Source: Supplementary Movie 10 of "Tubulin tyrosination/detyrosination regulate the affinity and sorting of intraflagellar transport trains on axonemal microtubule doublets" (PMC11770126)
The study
Intraflagellar transport (IFT) trains carry material along the microtubule doublets of cilia, anterograde (base to tip) or retrograde (tip to base). The authors test in the green alga Chlamydomonas reinhardtii whether tubulin tyrosination or detyrosination affects how trains associate with microtubules.

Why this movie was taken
Cilia of living cells are stripped of their membrane with a tiny shot of detergent (1% Igepal CA-630) from a micropipette, exposing the axoneme ("parent axoneme"). These cells have normal tubulin detyrosination; Movie 11 is the VashL mutant counterpart. IFT46-mNeonGreen labels the IFT-B part of trains. Single-panel TIRF movie, shown in greyscale in the frames seen; a green arrow marks an anterograde train and a magenta arrow a retrograde train. Printed clock from -1.534 s to +3.639 s, about 26 ms per frame; zero is probably the detergent shot or demembranation (not stated). Scale bar 2 µm.

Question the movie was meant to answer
What happens to anterograde and retrograde trains on the axoneme when the ciliary membrane is removed?

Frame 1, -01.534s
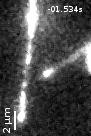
A cilium of a living *Chlamydomonas* cell is running intraflagellar transport inside an intact membrane, since the clock is still about 1.5 s before zero, which I take to be the detergent shot. At its core are nine microtubule doublets. In other work, kinesin-2 carries anterograde trains to the tip along the B-tubules, while dynein-2 brings remodelled retrograde trains back along the A-tubules, so opposing trains rarely collide. B-tubules are rich in detyrosinated tubulin and A-tubules in tyrosinated tubulin, a difference that may help sort the trains.

IFT46-mNeonGreen reports IFT-B, which travels in both directions. Along the long cilium it is concentrated in separate bright stretches with dimmer gaps, as expected for discrete trains rather than freely diffusing protein. The lower free end is probably the tip, where IFT-B could be accumulating for turnaround, but one frame cannot give direction, and the saturated stretches may hold several trains. A second, fainter process, probably another cilium partly outside the TIRF field, carries a bright IFT-B cluster near its end.

Stripping the membrane will remove confinement and dilute soluble factors and ATP, testing whether each class of train holds on to the doublets by itself. No loss of trains is evident yet.

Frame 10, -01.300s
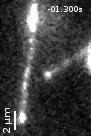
IFT-B remains on the axoneme as separate clusters, and nothing yet shows trains being released by detergent. In about 0.23 s the long stretches of IFT46-mNeonGreen along the shaft dimmed and broke up into small puncta, while the free end kept a compact bright cluster. This persistent pool supports that end being the tip, where IFT-B turns around.

The dimming is mostly gradual, so strong-laser bleaching or the cilium shifting in the thin TIRF field is more likely than train detachment, although early leakage of IFT-B cannot be excluded.

One mid-shaft cluster seems to shift tipward and a more distal one baseward, which would fit opposing traffic. However, their apparent speeds, roughly 5 µm/s, exceed typical *Chlamydomonas* IFT (about 2 µm/s anterograde, 3 µm/s retrograde), so changing brightness along the shaft probably contributes. The second cilium also retains its end cluster, with flickering shape and brightness.

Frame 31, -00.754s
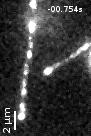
The cilium still carries many IFT trains, and none is clearly being released. One mid-shaft IFT-B cluster moves steadily tipward over roughly the last 0.35 s, while the tip pool stays almost in place, so the train is moving along the axoneme rather than the whole cilium sliding. That fits kinesin-2-driven anterograde transport, though its apparent speed, again about 5 µm/s, is faster than expected; its steady course makes flickering brightness a weaker explanation than I suggested earlier. A cluster nearer the base may be heading baseward, but I cannot follow it securely.

In the last 0.1 s, IFT46-mNeonGreen sharpens and brightens in both cilia at once, resolving the long shaft into separate trains and revealing IFT-B along the second. New trains could not load that fast, so both cilia probably settled closer to the glass, perhaps pushed by the pipette. This recovery means the earlier dimming owed more to position or focus than to bleaching.

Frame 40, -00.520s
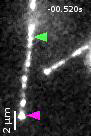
The trains are still motile, and traffic in both directions is now easier to see before the presumed detergent shot. A distal IFT-B train advances steadily toward the tip by about 1.2 µm, while the tip pool stays nearly fixed. A neighbouring cluster just short of the tip heads baseward, merges with it in the image, and appears to emerge on its basal side about 0.1 s later. The anterograde train keeps its course, which fits opposing trains passing on separate tracks, although overlapping fluorescence makes the retrograde train's identity through the crossing uncertain.

The anterograde train again moves at roughly 5 µm/s, and the baseward one seems faster still. Repeated excess speed may mean the time or length calibration is off.

The authors now mark an anterograde train nearer the base and a retrograde train still at the distal end, supporting that end as the tip; the latter has probably just turned around. No train is clearly lost, so motors and ATP still seem to be supporting transport.

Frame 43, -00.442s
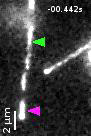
Transport is still running in both directions, and a retrograde train now appears to be leaving the tip pool. IFT46-mNeonGreen first stretches baseward from the tip, then fills the gap to the next cluster, leaving one continuous rod. That neighbouring cluster had meanwhile crept tipward, so the rod is probably an outgoing retrograde train overlapping an incoming anterograde one. With opposing trains on separate doublet tubules, they should be able to pass, but the fluorescence cannot yet resolve whether they do.

The marked anterograde train lies within a saturated stretch nearer the base and is not separately resolved; the authors' marker follows it about 0.5 µm tipward, and the retrograde marker covers a similar distance baseward. Both imply about 6 µm/s, again suspiciously fast.

The haze near the basal part of the shaft changes sides of the cilium. This is probably an out-of-focus segment swaying above the TIRF field, although leaked IFT-B cannot be excluded. The trains themselves remain aligned on the axoneme, so there is no clear sign of release.

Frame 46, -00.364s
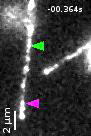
A retrograde train is now parting from the tip pool, so turnaround and transport are still running before the presumed detergent shot. Within the continuous rod at the tip, an IFT-B lobe separates and moves baseward over successive frames, staying with the authors' retrograde marker, while the tip pool holds its place. The rod's basal edge barely advances, so that edge may earlier have been the incoming anterograde train, which the retrograde train has since overlapped. That fits opposing trains passing on separate tubules, but the lobes overlap too much to prove it.

Farther up the shaft, a cluster contracts to a compact punctum and creeps tipward, as does the marked anterograde train. The speeds, about 4–5 µm/s tipward and 8–10 µm/s baseward, remain suspiciously high.

The shaft resolves into finer puncta, probably through better focus rather than trains fragmenting. Brighter streaks in the haze near the base remain ambiguous, but IFT-B stays aligned on the axoneme, with no clear release.

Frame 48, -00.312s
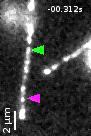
The retrograde train has now separated from the tip pool and is running toward the base. Its IFT46-mNeonGreen punctum moves about 0.4 µm baseward alongside the authors' marker, leaving a dim gap behind it while the tip end holds its place. This confirms that the rod seen earlier contained an outgoing train. An anterograde train is approaching it: the next cluster toward the base advances about 0.3 µm, narrowing the gap between them from about 1.9 to 1.1 µm. Their separation now allows a cleaner test of whether opposing trains can pass.

The marked anterograde train also separates from the bright stretch behind it as it moves tipward. The mid-shaft cluster distal to it barely moves, and could be a slower or paused train, or two overlapping ones. In the second cilium, two clusters advance toward its tip, so anterograde transport is active there as well. Apparent speeds still look too high, about 6–9 µm/s in both directions.

IFT-B remains aligned on both shafts, with no clear sign of demembranation.

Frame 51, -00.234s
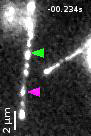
The opposing trains now meet near the tip, and the retrograde train keeps running baseward. Its IFT46-mNeonGreen punctum first touches the incoming anterograde cluster, then the two fuse into one bright spot at the authors' retrograde marker, which has moved about 0.7 µm baseward. This fits dynein-2 and kinesin-2 trains meeting without stalling on separate tubules, but they still overlap, so a completed pass is not yet visible. A fainter IFT-B punctum left between them and the tip drifts slightly baseward. It lies too far tipward to be the anterograde train emerging and is probably a second retrograde train.

Three clusters nearer the base, including the marked train, advance about 0.3–0.4 µm tipward. The mid-shaft cluster I thought might be paused is therefore moving anterograde. In the second cilium, one cluster still moves tipward, while IFT-B near the tip lengthens into a rod, perhaps from arriving and departing trains overlapping. No train is clearly released.

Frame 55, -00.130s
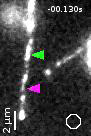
The main cilium keeps moving its trains after the authors add an octagon at -0.208 s. It probably marks the detergent shot, so zero, which I took for the shot, may instead be membrane loss.

The merged opposing trains now spread along the shaft and resolve into a dim retrograde part beside its marker and a brighter cluster tipward. That fits the anterograde train having passed on its own tubule, but the second retrograde punctum drifted baseward into the same place and could account for much of that cluster. The next anterograde train still advances, by about 0.5 µm.

The second cilium changes more abruptly: within about 26 ms its distal IFT-B rod shortens to a blurred, compact spot, the shaft dims, and a gap remains. Motors could not clear that much so fast. The cilium has probably been tilted out of the TIRF field by flow, since it dims and blurs together; early demembranation is possible, but no released trains are visible.

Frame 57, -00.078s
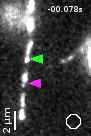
The main cilium keeps moving its trains in both directions, while the second cilium is leaving the TIRF field or starting to lose IFT-B. Near the tip of the main cilium, the IFT46-mNeonGreen cluster lengthens mostly tipward, by about 0.6 µm, and reaches the tip pool, while its basal edge extends slightly baseward. This favours an anterograde train emerging after the first encounter, overlapped by the second retrograde train. The marked retrograde train now meets the next anterograde cluster, setting up another crossing. Behind that cluster, the marked anterograde train sharpens into a compact head about 0.4 µm farther tipward.

In the second cilium, the distal IFT-B spot spreads, dims and vanishes within about 52 ms, and the visible shaft then shortens and fades from its distal end. Flow lifting that end from the glass explains this ordered loss best, but detergent reaching it first, with IFT-B dispersing, is possible. The main cilium shows no comparable release.

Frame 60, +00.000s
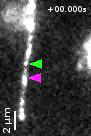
The main cilium's trains keep running through clock zero, so its motors still have ATP and probably an intact membrane. The octagon disappears at zero, so it probably marks the detergent pulse, with zero as its end or the start of demembranation.

The marked anterograde train advances about 0.5 µm and separates from the stretch behind as its own punctum. The next anterograde cluster also moves tipward, while the retrograde marker travels a similar distance baseward through it. Faint IFT-B then emerges on the cluster's basal side, fitting a second crossing on separate tubules, though overlap hides the retrograde train itself. Near the tip, the cluster's basal edge retracts tipward and the tip pool lengthens baseward to meet it, probably as an anterograde train arrives. Faint IFT46-mNeonGreen now bridges some gaps, through either overlapping trains or early loosening.

The second cilium's remaining shaft vanishes within 26 ms, and a spot then appears near its cell. Displacement by flow fits better than train release, but does not exclude demembranation.

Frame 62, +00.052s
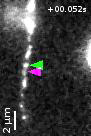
The main cilium is probably starting to lose its membrane from the tip, and much of the distal IFT-B goes with it. Within 26 ms the tip pool dims and breaks apart. By +0.052 s only three small, separate puncta remain in the distal third, with little IFT46-mNeonGreen between them. Motors could not clear the tip so fast, and the puncta are sharp rather than blurred, so release of loosely held IFT-B fits better than lifting out of focus, though flow moving the tip cannot be excluded. The survivors are probably train remnants still held on the doublets.

Nearer the base, the trains hold together. A dim punctum has separated on the basal side of the anterograde cluster, beside the retrograde marker, strengthening the case for a completed second crossing. The marked anterograde train advances only about 0.1 µm, perhaps slowing as ATP is diluted, although this interval is short.

The similar distal-first loss makes detergent a more credible cause of the second cilium's disappearance than I allowed.

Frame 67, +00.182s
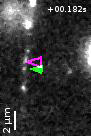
The membrane is probably now opening along the main cilium, and IFT-B is being lost from much of the axoneme. The distal puncta fade almost in place, and the tip is dark by +0.182 s, as expected if train remnants detach rather than being transported away. IFT46-mNeonGreen also thins from the shaft nearer the base. One cluster short of the former tip blurs and then sharpens again, so focus or axoneme movement contributes to the dimming.

The marked trains meet at about +0.10 s. The anterograde train remains a compact punctum and advances about 0.4 µm in all before dimming sharply, so its motors probably still work at first. The retrograde marker continues about 1 µm baseward, but its train never separates clearly from the neighbouring IFT-B. That marker is now hollow, probably the authors' sign that the train has detached or been lost. A faint spot off the axoneme could be released IFT-B, but its origin is not visible. Earlier retention of anterograde over retrograde trains is suggested, not yet established.

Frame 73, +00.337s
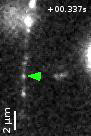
Anterograde transport is outlasting visible retrograde traffic on the main cilium. The marked anterograde train advances about 0.8 µm and becomes clearer again, so its earlier dimming was not lasting loss. The next train toward the tip moves about 0.6 µm, and two puncta nearer the base also creep tipward. A small punctum emerges from the bright basal cluster, perhaps another train setting out. At 4–5 µm/s, close to the apparent speed before the shot, these trains contradict my suggestion that ATP dilution was slowing them, so either ATP remains or this stretch is still enclosed.

The authors drop the retrograde marker, and I see no punctum running baseward, which fits loss of that train from the axoneme, though its detachment is still unseen. Faint IFT-B flickers near the former tip, so the distal axoneme may not be empty.

The off-axoneme spot is probably not released IFT-B: it becomes two aligned spots, one moving away from the neighbouring cell at similar speed, as expected for anterograde transport on a returning second cilium.

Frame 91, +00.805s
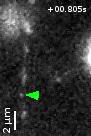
Anterograde transport is still powered. Four IFT-B trains, from one leaving the basal cluster to the most distal, advance about 1.8–2.2 µm tipward while keeping roughly their spacing. Such uniform motion could mean the axoneme is sliding, but the basal cluster shifts much less, so kinesin-2-driven transport fits better. The speed, about 4–5 µm/s, shows no slowing, so ATP probably remains, perhaps under membrane that is still intact. The distal train crosses the stretch that went dark and by +0.8 s is close to where the tip pool had been, so the doublets there still serve as a track.

IFT46-mNeonGreen nevertheless fades and flickers along the shaft, and the basal cluster dims sharply in the last 78 ms. Changing focus, bleaching or IFT-B loss could contribute. Between the trailing trains a faint punctum may run baseward at 8–9 µm/s, but it lasts only a few frames and about 0.7 µm, too little to call a retrograde train.

On the second cilium, the outer spot stays still, as IFT-B held at the end of that axoneme would. A faint punctum sets out from its cell at about +0.6 s and runs some 0.8 µm outward, so anterograde transport continues there too.

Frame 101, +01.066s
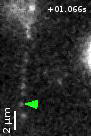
The most distal anterograde train has almost stopped while those behind it keep moving, so transport is no longer uniform along the main cilium. That leading IFT-B punctum advances only about 0.15 µm, whereas the marked train moves about 0.9 µm and halts its approach nowhere, closing the gap from about 2 to 1.2 µm. The following cluster resolves into two puncta that move a similar distance, the trailing train covers about 1.2 µm, and IFT-B also extends tipward from the basal cluster, probably as another train leaves. This unequal motion strengthens the case against axoneme sliding.

The leading train may have reached the tip, or it may be stalled on exposed doublets where ATP has been diluted while more basal membrane still holds ATP. Either way it stays on the axoneme rather than detaching at once. The moving trains grow dimmer, through bleaching, focus or partial IFT-B loss. I can follow no punctum baseward, so the retrograde candidate I suggested earlier remains unsupported.

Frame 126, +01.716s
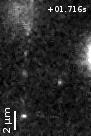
Anterograde trains are now collecting at the end of the track. The marked train runs on at about 4–5 µm/s, meets the halted leading train by about +1.3 s and stops with it, and the authors drop its marker. At least one more IFT-B train follows and joins them at about +1.55 s. The pooled IFT46-mNeonGreen spot stays fixed and brightens while the shaft dims, so merging probably adds signal, though better focus may help. Because trains travelled right up to this point without slowing, local ATP loss, which I suggested for the leader, is now less likely than arrival at the axoneme's distal end or a block there.

Two trains behind them show that halting is not confined to the end. One stops about 3 µm short of the pool from about +1.07 to +1.33 s, then restarts and runs at about 4 µm/s, so its motors and track were only briefly disengaged or blocked. Another reaches a place about 4.5 µm short, where IFT-B already sat still, and has barely moved since about +1.5 s.

No IFT-B visibly leaves the pool baseward, consistent with retrograde transport failing while anterograde trains remain bound. On the second cilium, the outbound punctum reaches the end spot at about +1.25 s, and that spot brightens, so IFT-B is delivered and kept there as well.

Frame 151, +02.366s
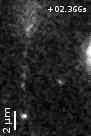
Anterograde IFT-B keeps collecting at the end of the track, while the train stalled mid-shaft stays bound and is then overtaken or set moving. The train ahead of the stall reaches the pool and disappears into it by about +1.97 s, covering the last stretch at roughly 5 µm/s. The pool then stays bright and fixed with an almost empty gap behind it, and no train visibly leaves baseward.

The mid-shaft train advances only about 0.3 µm over some 0.4 s. The next train behind it also hesitates, barely moving until about +1.8 s, but then runs on at 5–6 µm/s, meets the stalled train at about +2.15 s, and a punctum continues tipward at only slightly reduced speed. By +2.37 s this punctum lies about 1 µm beyond the stall, and weaker IFT-B remains at the old place. Either the trailing train passed the stalled one, perhaps on another doublet, or the stalled train restarted. Running motors behind and beyond the stall argue against ATP having run out everywhere and favour a local block or a temporary loss of motor activity.

A basal IFT-B cluster brightens abruptly, then fades, more likely through focus than loading.

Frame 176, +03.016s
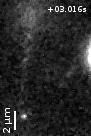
Trains are still moving anterograde, but fewer stay visible along the main shaft, while the end pool holds. The more distal of the two IFT-B puncta runs about 1.2 µm tipward by +2.57 s at nearly 6 µm/s, then is lost from view by +2.68 s, about 2 µm short of the pool. Detachment from the doublets would explain that, but bleaching or defocus could too.

A further train reaches the stall site at about +2.5 s, and the two make one brighter spot. A faint punctum then runs roughly 1.3 µm on from there by about +2.86 s, leaving only weak IFT-B behind. Much of the IFT-B at the stall may therefore have moved on tipward, although some could have detached in place.

Nearer the base, another train runs about 1.2 µm and halts near +2.86 s, about 6 µm short of the pool, while a fainter one behind it sets out from the basal stretch. Motors there probably still have ATP, and halting again affects one train at a time. No IFT-B visibly runs baseward. The pool stays fixed and only slightly dimmer, as expected for strongly held or trapped trains.

On the second cilium, the end spot flickers and fades without moving away, while a punctum held near the cell starts outward at about +2.7 s and covers some 1.3 µm, so anterograde transport continues there.

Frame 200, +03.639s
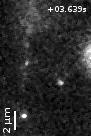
Anterograde transport lasts to the end of the recording, and IFT-B is held at the distal ends of both cilia. On the main axoneme, a train that left the basal stretch sharpens and runs about 1.5 µm tipward from +3.33 s at roughly 5 µm/s. Ahead of it, the train halted about 6 µm short of the pool restarts at about +3.2 s and advances some 1.3 µm by +3.48 s before becoming hard to follow. Such a restart means the halted train had kept its hold on the doublets and its motors could work again, so kinesin-2 probably still has ATP more than 3 s after the shot. A dimmer punctum behind them stays put from about +3.43 s and may be stalled. The end pool remains fixed and brightens with no visible arrival, probably through better focus.

On the second cilium, the outbound IFT-B punctum reaches the end spot by about +3.22 s and stops there. That spot then stays bright, which supports anterograde delivery and end accumulation there too.

No train visibly runs baseward. The movie therefore fits anterograde trains holding the doublets after retrograde traffic is lost, as stronger attachment to detyrosinated B-tubules would predict. Retrograde detachment itself was never clearly seen, and how much membrane remained is unknown.

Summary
Intraflagellar transport moves trains between the base and tip of a cilium along microtubule doublets. From other work, kinesin-2 drives anterograde trains on B-tubules and dynein-2 drives retrograde trains on A-tubules. Before the detergent, IFT46-mNeonGreen shows IFT-B in many trains moving both ways. From -0.364 s the marked retrograde train leaves the tip pool, and it meets anterograde trains near -0.23 s and again near zero. The first anterograde train keeps one steady course through its encounter, as separate tracks would allow, though overlap prevents proof that the retrograde train does too.

An octagon shown from -0.208 s to zero very probably marks the detergent, as a similar symbol does in the authors' other movies. IFT-B is then lost from the tip toward the base: the distal IFT-B breaks up by +0.052 s, the tip is dark by +0.182 s, and mid-shaft signal falls by more than half while the base stays bright. The marked retrograde train is lost from view. Anterograde trains keep running at their earlier apparent speed and cross the darkened stretch. From about +0.83 s the leading train halts where the tip pool had been, and others join it. Several trains also pause along the shaft; at least two restart. The second cilium, displaced or stripped before zero, comes back much dimmer and shows only outward runs. New anterograde runs continue to +3.639 s.

By the printed clock, trains run at about 5 µm/s anterograde and 8 µm/s retrograde before the shot, about 2.5 times the published 2.1 and 3.0 µm/s (PMC5662288) and nearly three times those in the companion VashL movie. The visible cilium, about 12 µm, has a normal length, so the clock is probably wrong and real times longer.

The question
Partly. After the presumed demembranation, anterograde trains stay on the axoneme, keep moving and collect at its distal end. The frames from +0.337 s to +0.805 s, +1.716 s and +3.639 s show this well. Retrograde trains disappear from view: the authors' marker turns hollow at +0.182 s, which their movie description gives as detachment, and is then dropped. Afterwards I find no sustained baseward run, only one brief, unconfirmed candidate near +0.55 s. In the VashL movie, baseward trains remain visible after the shot, so such trains can be seen in this kind of recording. This fits weaker binding of retrograde trains to the doublets. However, the marked train was overlapping other IFT-B when it was lost, so I never saw it detach. Fading, focus changes and the unseen membrane limit the conclusion. One cell pair with normal detyrosination cannot show that tubulin modification is the cause; that needs the VashL comparison.

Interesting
1. Anterograde trains run for more than 3 s of printed time after zero without clear slowing. ATP may remain under basal membrane, or it may diffuse away slowly. I am fairly sure of the movement but not of the cause. A membrane dye imaged together with IFT46, and detergent containing apyrase or added ATP, would separate these.

2. IFT-B collects at the distal ends of both cilia with no visible return. On the second cilium, outbound trains are seen to arrive at about +1.25 s and +3.22 s. Turnaround may fail because retrograde trains cannot form, or cannot hold the doublets once formed. I am confident of the accumulation on the main axoneme and fairly confident on the second. Labelling dynein-2 and IFT-A as well, and bleaching the pool to follow exchange, would test this.

3. Single trains halt mid-shaft while others keep moving, and some restart: one pauses from about +1.07 to +1.33 s, and another from about +2.86 to +3.2 s. A third halts from about +1.5 s until a trailing train reaches it near +2.15 s and a punctum runs on. This could be a local obstacle on one doublet or motors that switch off briefly, rather than general ATP loss. I am fairly confident of the two restarts, less so of what happened at the third. Repeated recordings with kinesin-2 labelled, then electron tomography of the same axonemes, could show whether stalls recur at the same place and whether the lattice is broken there.

